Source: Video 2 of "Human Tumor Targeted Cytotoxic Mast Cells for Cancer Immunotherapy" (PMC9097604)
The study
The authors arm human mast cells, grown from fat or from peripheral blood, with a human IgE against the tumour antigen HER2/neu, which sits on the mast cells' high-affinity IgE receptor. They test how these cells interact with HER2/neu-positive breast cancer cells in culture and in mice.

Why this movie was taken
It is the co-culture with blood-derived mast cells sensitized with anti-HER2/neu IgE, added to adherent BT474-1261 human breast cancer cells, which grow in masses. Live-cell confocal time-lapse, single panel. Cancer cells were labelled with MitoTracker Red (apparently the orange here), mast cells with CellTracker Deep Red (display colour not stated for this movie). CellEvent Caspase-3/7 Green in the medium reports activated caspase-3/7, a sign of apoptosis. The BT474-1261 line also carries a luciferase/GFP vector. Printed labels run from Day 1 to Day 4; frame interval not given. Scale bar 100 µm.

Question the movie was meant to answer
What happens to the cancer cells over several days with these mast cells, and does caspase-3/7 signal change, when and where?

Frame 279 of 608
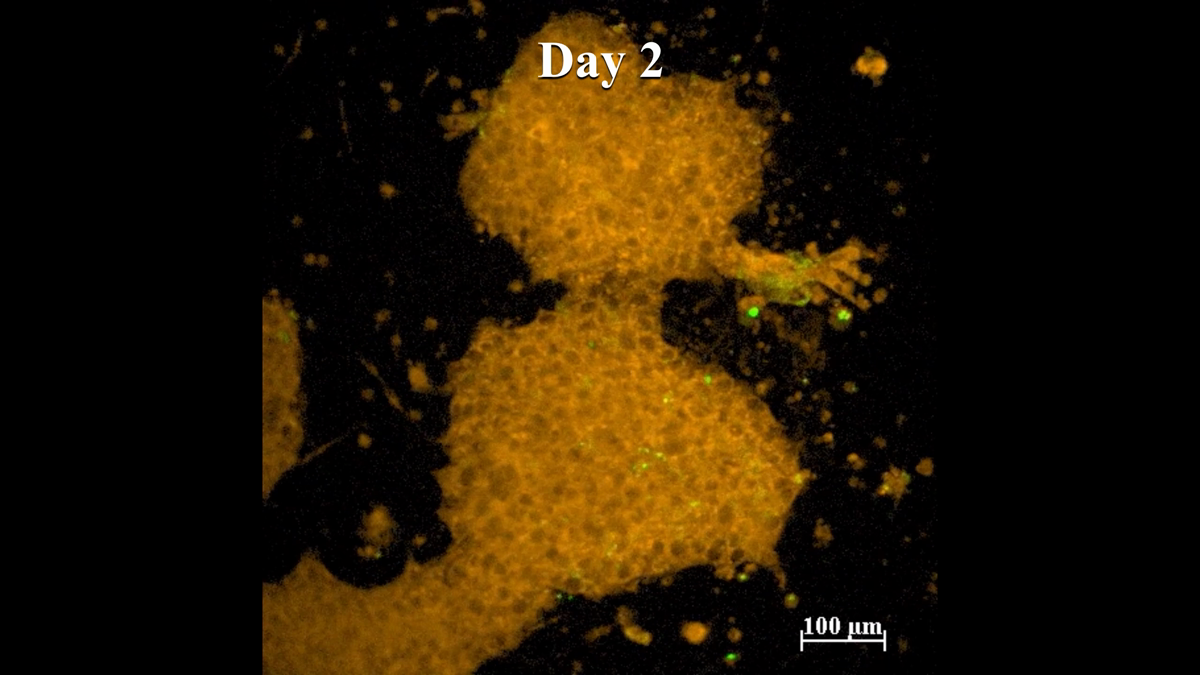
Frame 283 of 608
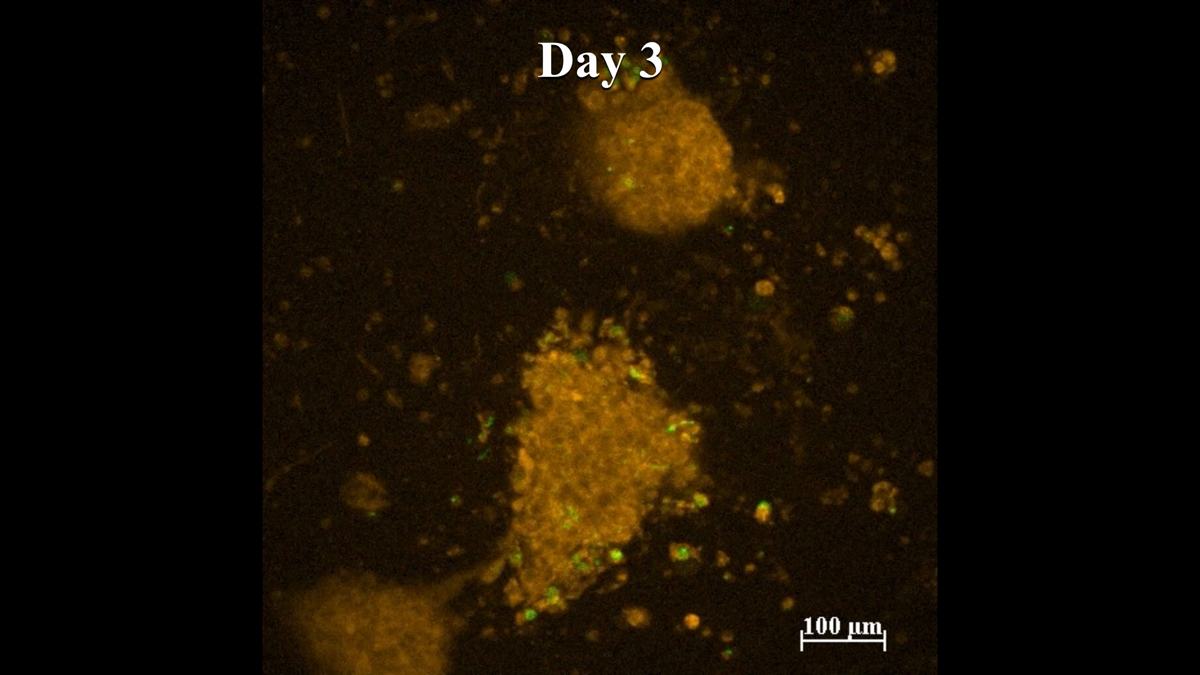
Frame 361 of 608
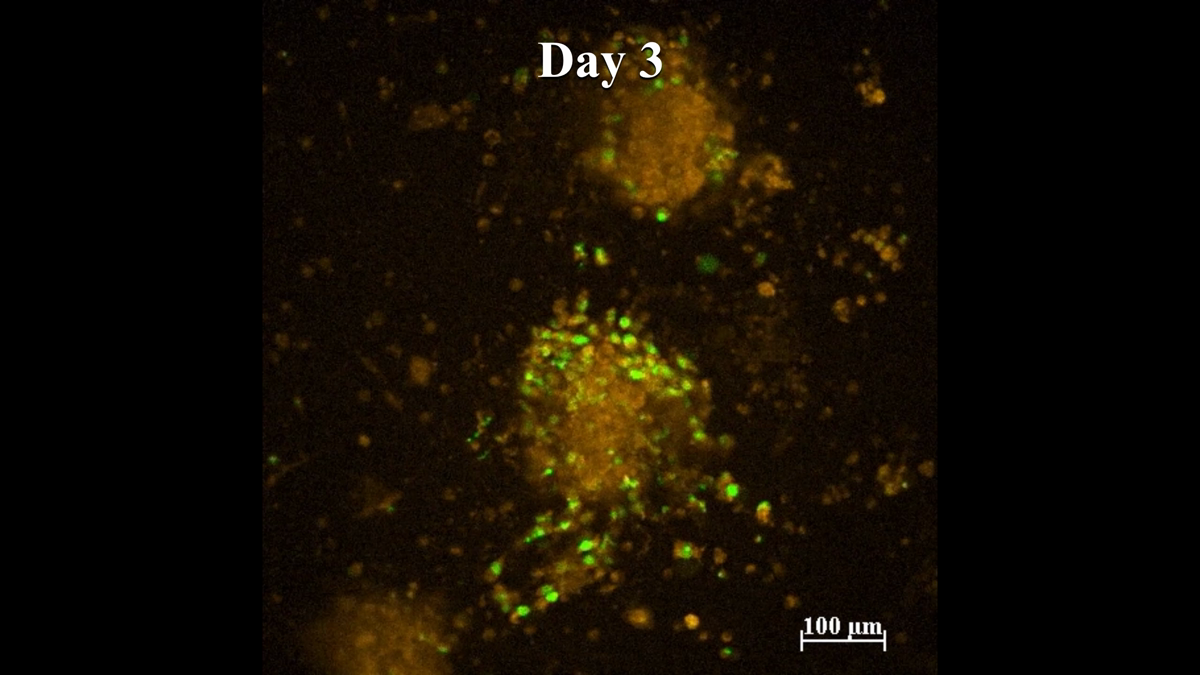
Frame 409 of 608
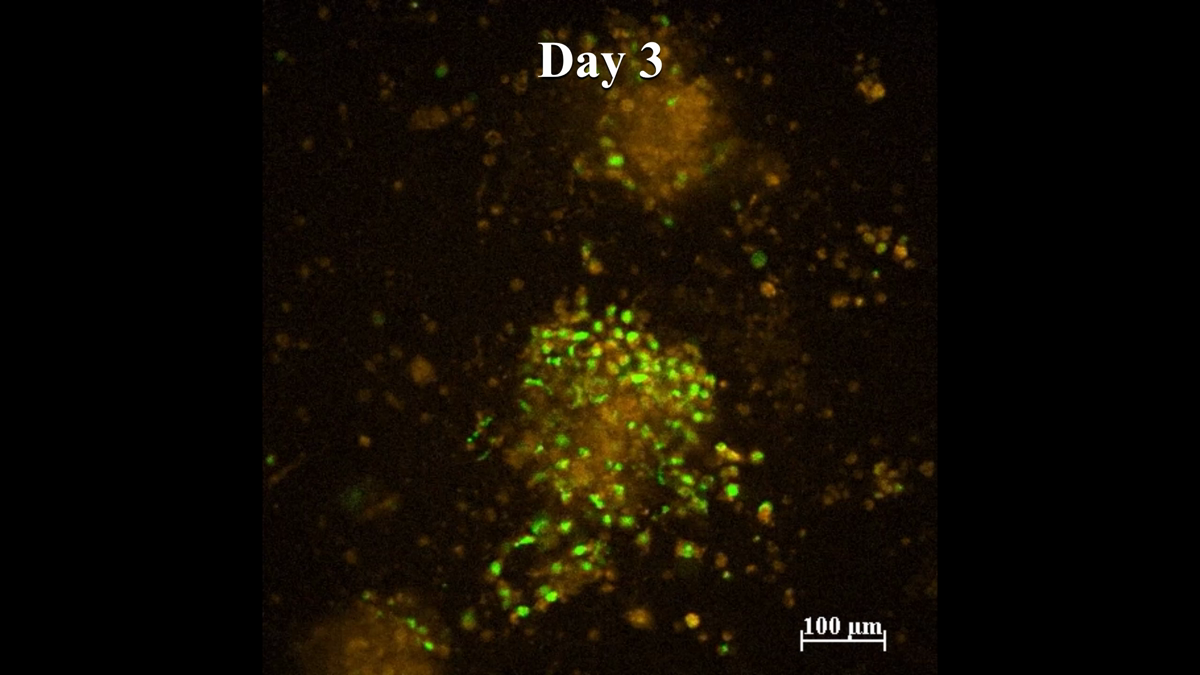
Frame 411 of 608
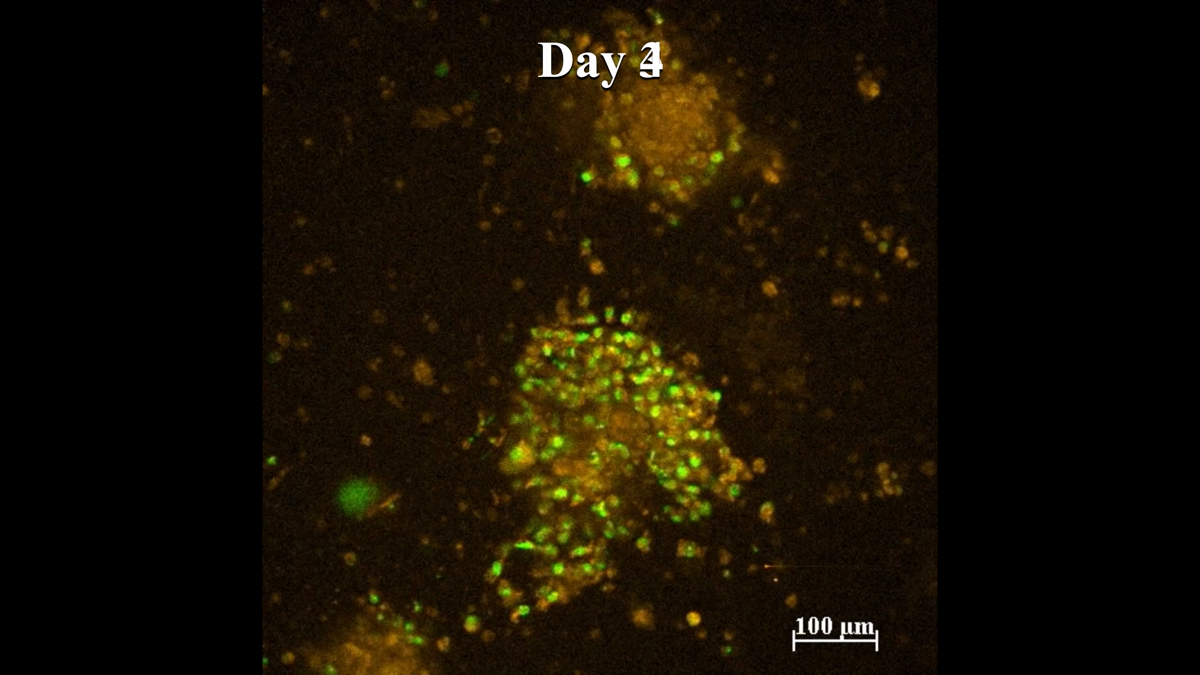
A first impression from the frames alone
Field-wide loss of spread form precedes most caspase-3/7 activation. At frame 279 the colonies are broad, joined sheets with sparse reporter signal. At frame 283 (Day 3 label) every colony has contracted, the broad neck is gone and the left-edge colony has left view, while loose cells remain where the sheets had been. Most of the reporter signal comes later (frames 309-409). Loss of anchorage or junctions may therefore be the first collective injury and apoptosis the consequence (anoikis is known in epithelia). Mast-cell proteases cutting matrix or adhesion proteins are a guess. The probable recording gap hides the onset, and handling or a medium change could have detached the sheets.

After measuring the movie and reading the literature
Tumour islands shrink before most caspase signal appears
In 7 of 10 breast cancer islands in two films with antibody-armed mast cells, most of the shrinkage came before most of the apoptosis signal, but one island went the other way and no control film shows whether the mast cells' targeting causes it.

The tests that would show cause cannot be run: there is no control movie, caspase inhibition or adhesion reporter. The printed controls speak partly against a specific mechanism. With non-specific IgE, a crisp island becomes a blurred dome with loose cells by Day 2, and another is a ragged clump by Day 5, both without caspase signal. Some loss of spread form therefore needs neither targeting nor caspase activation, and rounding alone does not appear sufficient to kill. That weakens simple anoikis.

What is seen is an order. Bulk shrinkage precedes bulk caspase-3/7 signal in 7 of 10 islands across two movies. In Video 2 it holds for 2 of 5: the upper and lower colonies fall to 38% and 55% of their area at frame 209 while green is 0.8% and 3.9% of its value at 595. One small colony goes the other way, turning green before it frays and vanishes. The bottom-left colony depends on display settings, and the left-edge one cannot be scored. The collapse lies in a recording gap, and green in the retained footprint rises tenfold across it (0.07% to 0.75%) before reaching 28.8%, so onset is not resolved there. Fixed marks hardly move, so the field is the same.

Video 1 carries more weight. Half of the shrinkage precedes half of the green in 5 of 5 islands at every cut-off; the stricter onset test holds at every cut-off in 4 of 5. The three small islands fluctuate and are weak. In the large right island, area falls by about a third by frame 436 with 0-114 green pixels, partly within a continuous run. In this one island, viewed closely, cells stay joined and corners stay tethered while edges pull in. That suggests contraction of a connected sheet, not failed junctions, but cell loss was not separated from compaction. Reporter lag and threshold could hide low early caspase activity.

The paper prints contracted islands (Fig 3B-C) and lists cell-shape and hemidesmosome terms for specific against non-specific IgE (Figs 4C, 6C, F), but the text read does not describe or time contraction. Its 'Day 2' panel is the movie's 'Day 3' stage, so day labels cannot time the event. Tryptase is a poor candidate, since knockdown and Nafamostat left apoptosis; chymase and TNF are open. The nearest paper opened shows chymase shrinking epithelial cells without death. What is left as new is the order in tumour islands with armed mast cells: real in most islands, modest, and unexplained.

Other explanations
1. Non-specific rounding from culture, mast cells themselves, dye or imaging stress (0.4). For: Fig 3A (non-specific IgE) goes from crisp sheet to blurred dome with loose cells by Day 2, no green; Fig 7I psIgE Day 5 is a ragged clump, no green; spindle-shaped cells in Video 1 also round up. Against: Fig 3A footprint does not clearly shrink by eye (one colony, not measured).
2. Handling or medium change in the gap (0.15 alone, Video 2). For: abrupt, wholly in the gap. Against: fixed marks stay; Video 1 shrinks within continuous runs.
3. Rim cells died and floated off unseen (0.2). For: margin green at 283; satellite colony goes green first. Against: zone later lost had 0.14% green at 267-281; Video 1 right colony pulls in with cells joined. Cell number not measured.
4. Display, focus or bleaching (0.05 overall). For: bottom-left colony depends on it. Against: neck lost, shapes change, three cut-offs agree.
5. Anoikis after protease cutting of matrix (0.1). For: chymase shrinks epithelial cells (PMC8156481). Against: tryptase knockdown and Nafamostat leave apoptosis; psIgE islands round without green; no adhesion measurement. Chymase untested.

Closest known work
Nearest, opened: PMC8156481 (passages). Purified mast-cell chymase cut bronchial epithelial cell area from 6 h (-24.6% by 36 h) with no cytotoxicity or detachment. Same: shape loss without death. Differs: single non-tumour cells, no mast cells, no later apoptosis. Left as new: that joined tumour islands shrink first and show caspase later in IgE-armed mast-cell co-culture.
Opened: PMC6387946 (passages), same group, SK-BR-3 with CellEvent; passages found give no retraction-before-caspase order. PMC9220880 (passages), nanotubes and blebbing around tumour-cell apoptosis; passages found report no island contraction.
Not opened (abstract openings only): PMC6117259 (integrin inactivation, anoikis via RhoA-ROCK); PMC5361184 (mast-cell chymase and smooth-muscle apoptosis).

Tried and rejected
Cell spacing by autocorrelation gave no usable peak, so compaction versus cell loss is open. First kept/lost-zone count was contaminated by the Day label, redone. Frames 223-281 rejected as sole baseline (display change). Whole-field Video 1 area replaced by per-colony areas. Small-colony areas in Video 1 fluctuate and are weak. Bottom-left Video 2 colony fails against frame 209. Literature search on HER2 islands contracting under T or NK cells gave no direct match.

